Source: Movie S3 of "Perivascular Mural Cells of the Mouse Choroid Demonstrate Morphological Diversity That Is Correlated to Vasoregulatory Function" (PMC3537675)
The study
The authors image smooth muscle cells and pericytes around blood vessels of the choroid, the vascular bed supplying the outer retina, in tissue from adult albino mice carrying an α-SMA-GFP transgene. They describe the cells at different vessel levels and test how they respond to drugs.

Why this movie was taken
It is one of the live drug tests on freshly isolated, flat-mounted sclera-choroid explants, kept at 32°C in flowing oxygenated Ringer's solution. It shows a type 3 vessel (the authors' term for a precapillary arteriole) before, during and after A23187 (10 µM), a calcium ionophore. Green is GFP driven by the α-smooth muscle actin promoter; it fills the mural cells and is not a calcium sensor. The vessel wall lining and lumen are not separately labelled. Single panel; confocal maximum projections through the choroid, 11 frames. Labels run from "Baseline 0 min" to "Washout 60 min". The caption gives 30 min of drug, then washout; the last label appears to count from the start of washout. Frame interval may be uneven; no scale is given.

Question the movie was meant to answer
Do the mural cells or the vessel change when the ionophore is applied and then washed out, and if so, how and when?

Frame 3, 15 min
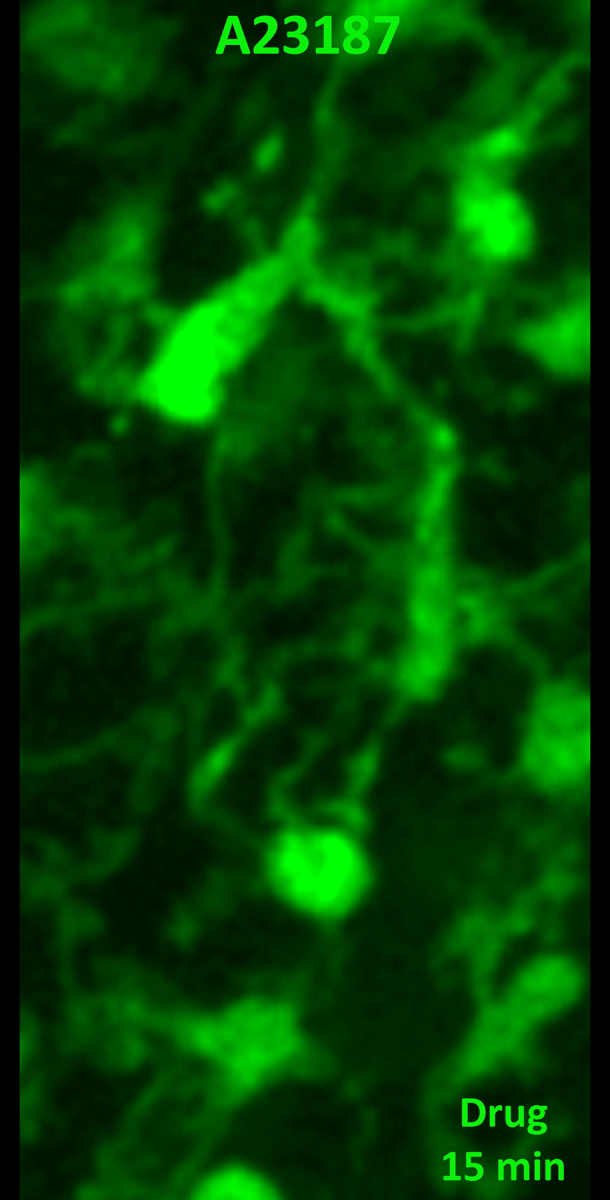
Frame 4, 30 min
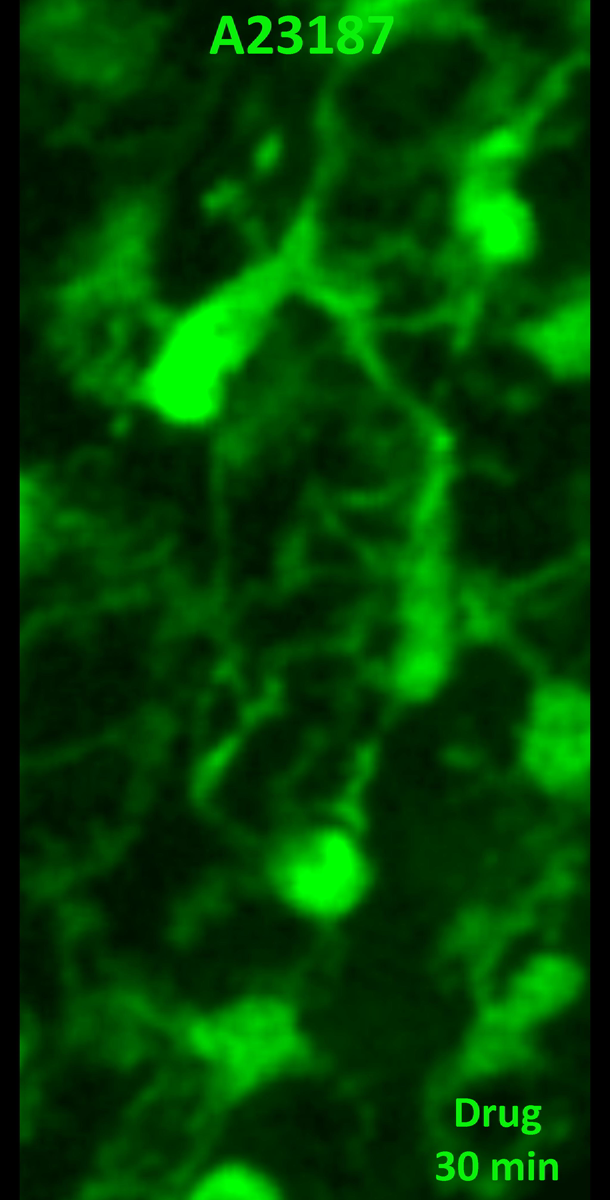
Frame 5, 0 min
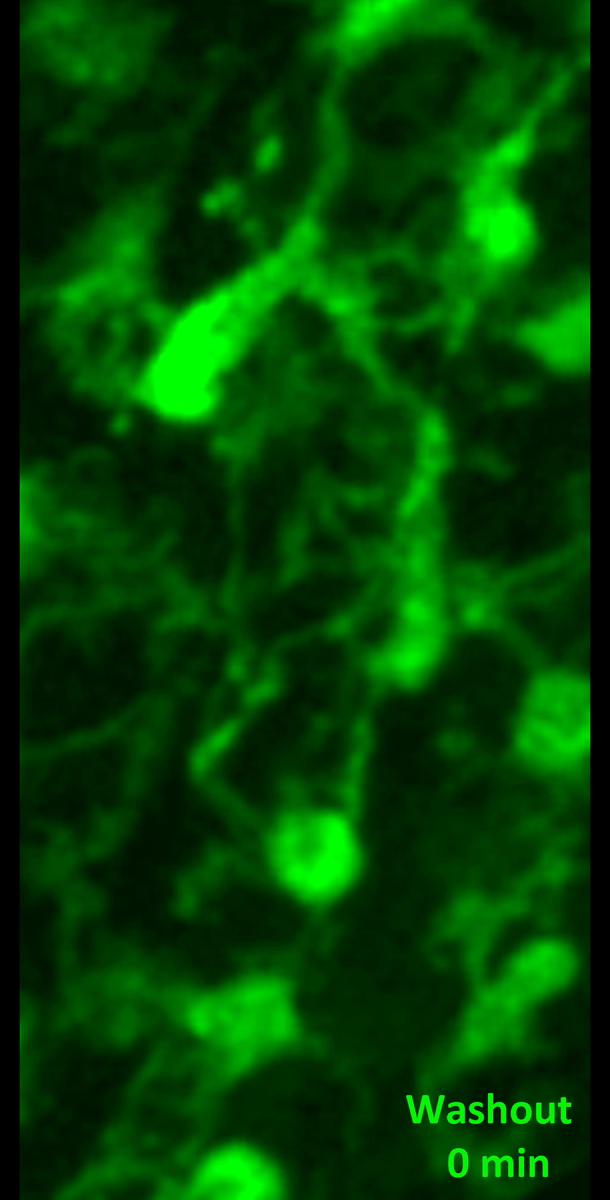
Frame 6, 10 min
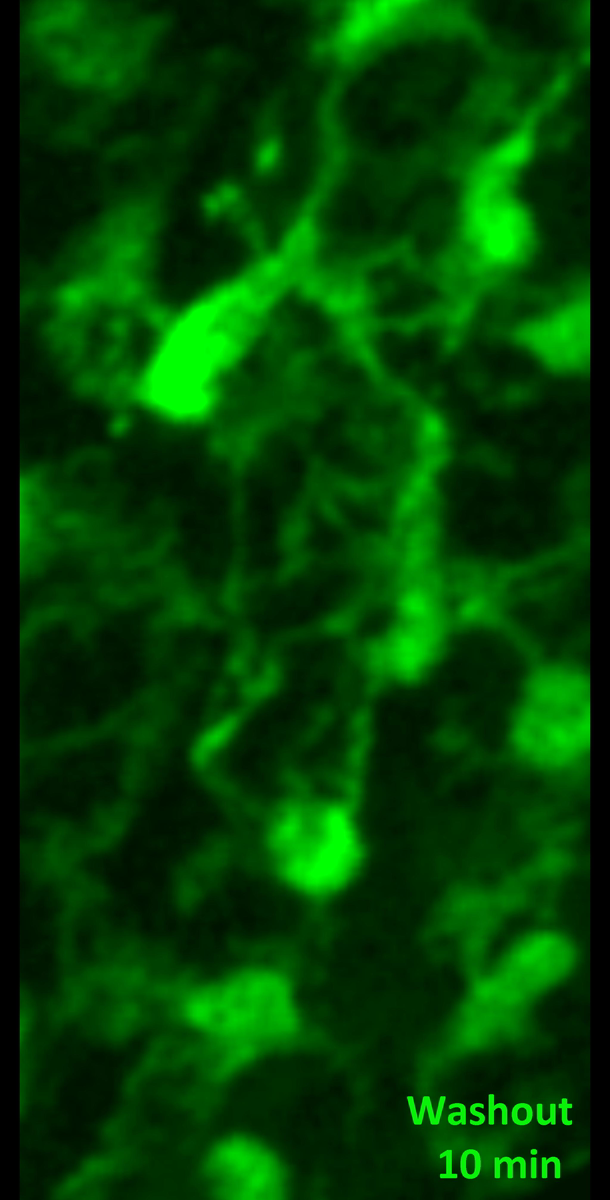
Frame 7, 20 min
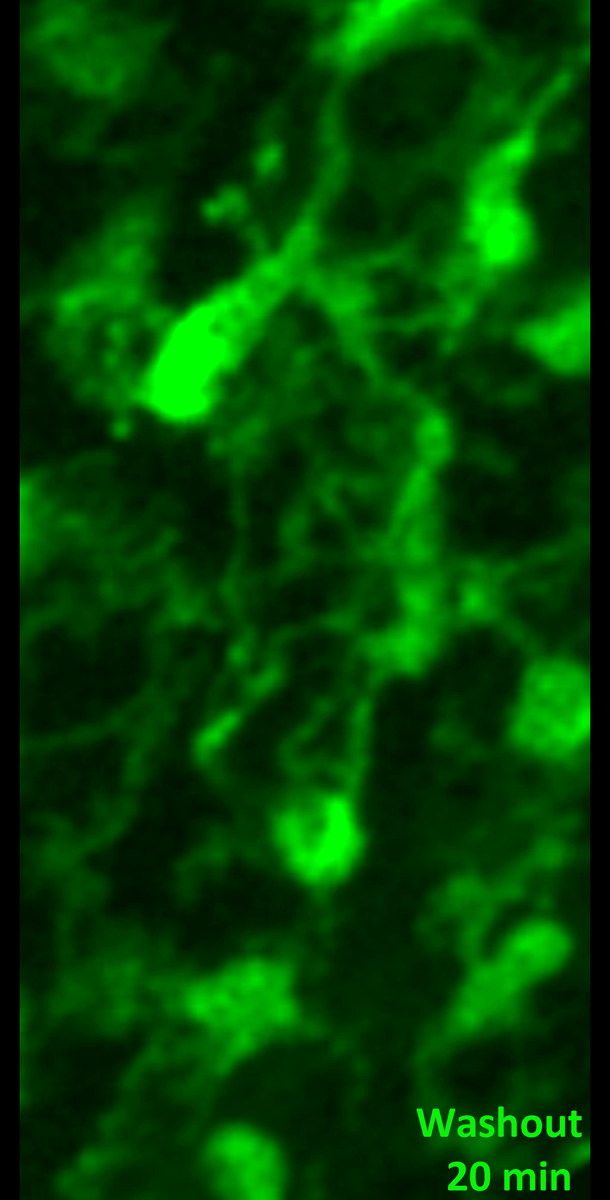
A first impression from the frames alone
Late, one-directional shortening of the network that starts around the switch to washout and does not reverse. Seen: spacing barely changes during 30 min of ionophore. It then falls by nearly 3% along the vessel by the first washout frame and by nearly 6% by 20 min, with only about 1% across. The forked cell is almost still, and cells beyond the round soma are carried toward it as a group. Inference: a simple tilt would compress the field evenly, so a local source fits better. That source could be delayed myosin tension from retained ionophore, calcium-driven injury contracture, or recoil after the bath change. Failure to recover in 60 min of washout is unusual for ordinary reversible tone.

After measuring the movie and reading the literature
Choroid tissue shortens late and stays shortened
In one piece of mouse choroid, cells hardly moved during 30 minutes of a calcium-raising drug, then drew together by about 6% along one direction around and after the change to washout and stayed that way for an hour, but the movie cannot tell contraction from bending or slipping of the tissue.

The cause cannot be tested with this movie: there is no vehicle switch, z-stack, scleral landmark or myosin block, and there is one ionophore explant. The movement itself is real.

During 30 minutes of A23187 the cells keep almost the same spacing: strain along the vessel direction is -0.4%. By the first washout frame it is -3.3%, by 20 min -5.9%, by 60 min -6.8%, with about 1.5% across. All 7 landmark pairs spanning the compressed zone shorten by 6-15%. Of 7 pairs outside it, 6 end within about 2% of the start; one lengthens by 14%.

Two details need correcting. The shortening is not centred on the long segment. It first lies in an oblique band, strongest at the left edge, and then widens: windows compressed by more than 4% number 0 of 140 at drug 30 min, 56 at washout 0, 112 at 20 min and 138 at 60 min. The windows overlap, so the last count overstates the spread. Nor does it begin strictly at the switch: 9 of 140 windows already exceed 2% at drug 30 min. The gap between the last drug frame and the first washout frame is not stated.

Simple display and scanning faults are excluded, because points on the same rows move by different amounts. A synthetic even compression is recovered as even, which disfavours a rigid tilt but not a curved bend, a fold or sliding layers. Two regions lose sharpness abruptly at the first washout frame and the round soma fades from the drug period on, so some depth change is possible.

Neither of the other 2 live movies shows a late net shortening of this size. Their net strain is about 0.8% and 1.1%. Endothelin-1 does give local strain of 7-9% during drug, balanced by stretch nearby. So uneven local strain alone does not separate contraction from passive deformation.

I lean to passive deformation of the explant (about 45%) over delayed contraction or injury contracture (about 40%). Timing, band position and single-axis net strain favour the first; the precursor, size and shortened segment favour the second.

The paper reports lasting constriction for this movie, only fractionally reversed at 60 min, so failure to recover is not unusual in its terms. It plots only cross-sectional area at 15 min. Persistent pericyte contraction is known in ischaemic retina (PMC6701129). What remains new is late shortening along the vessel direction in one field.

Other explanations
1) Delayed, sustained calcium-driven contraction or injury contracture, about 40%. For: contractile cells given a contractile drug; the weak precursor (9 of 140 windows; -1.0% along and -1.2% across near the long segment); the long segment shortens about 10%; S2 shows that drug contraction can give local strain of 7-9%; lasting constriction in the caption. Against: almost nothing at 5-15 min; the long segment does not clearly widen (43.5 to 46.5 px); peak strain is not on it.
2) Rigid tilt of the whole field, about 5%. Against: uneven strain versus the even synthetic control. A curved bend stays open.
3) Imaging or assembly fault, about 10%. Rescaling and row-wise drift are excluded; changed stack limits, depth-dependent sliding or a long gap between frames 4 and 5 are not, and the local sharpness drop at frame 5 speaks for some depth change.

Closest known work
Nearest: PMC3537675 (source, opened): same movie; A23187 constriction, early, by diameter, long-lasting after washout. Left as new: late shortening along the vessel direction in one field, cause unknown.
PMC6701129 (opened, passages): alpha-SMA and calcium-dependent pericyte constrictions in ischaemic retina are delayed and persist after recanalisation; differs in trigger and in measuring focal narrowing.
PMC6971292 (opened, passages): brain precapillary sphincters change length, but it falls on stimulation (dilation) and rises in the undershoot; opposite sense.
PMC8836177 (opened, passages): A23187 constricts rat skeletal muscle arteries; no axial shortening in the passages returned.
PMC7139401 (opened, passages): alpha-SMA cells in mouse choroid, fixed tissue.
Ten searches returned no closer match (35 and none beyond these nine result sets).

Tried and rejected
Rescaling and raster distortion: rejected. Rigid tilt: disfavoured. General bleaching: not seen over most regions; focus change only partly excluded, with sharpness drops at frame 5 in two regions. Buckling versus tension from path tortuosity: the traced path jumps (1.008-1.043 for the long segment), so no conclusion. Thresholded forked-cell and right-soma sizes: unstable late, not used. My first claim that compaction is merely smaller in the controls was narrowed: true of net strain, not of local strain in S2.

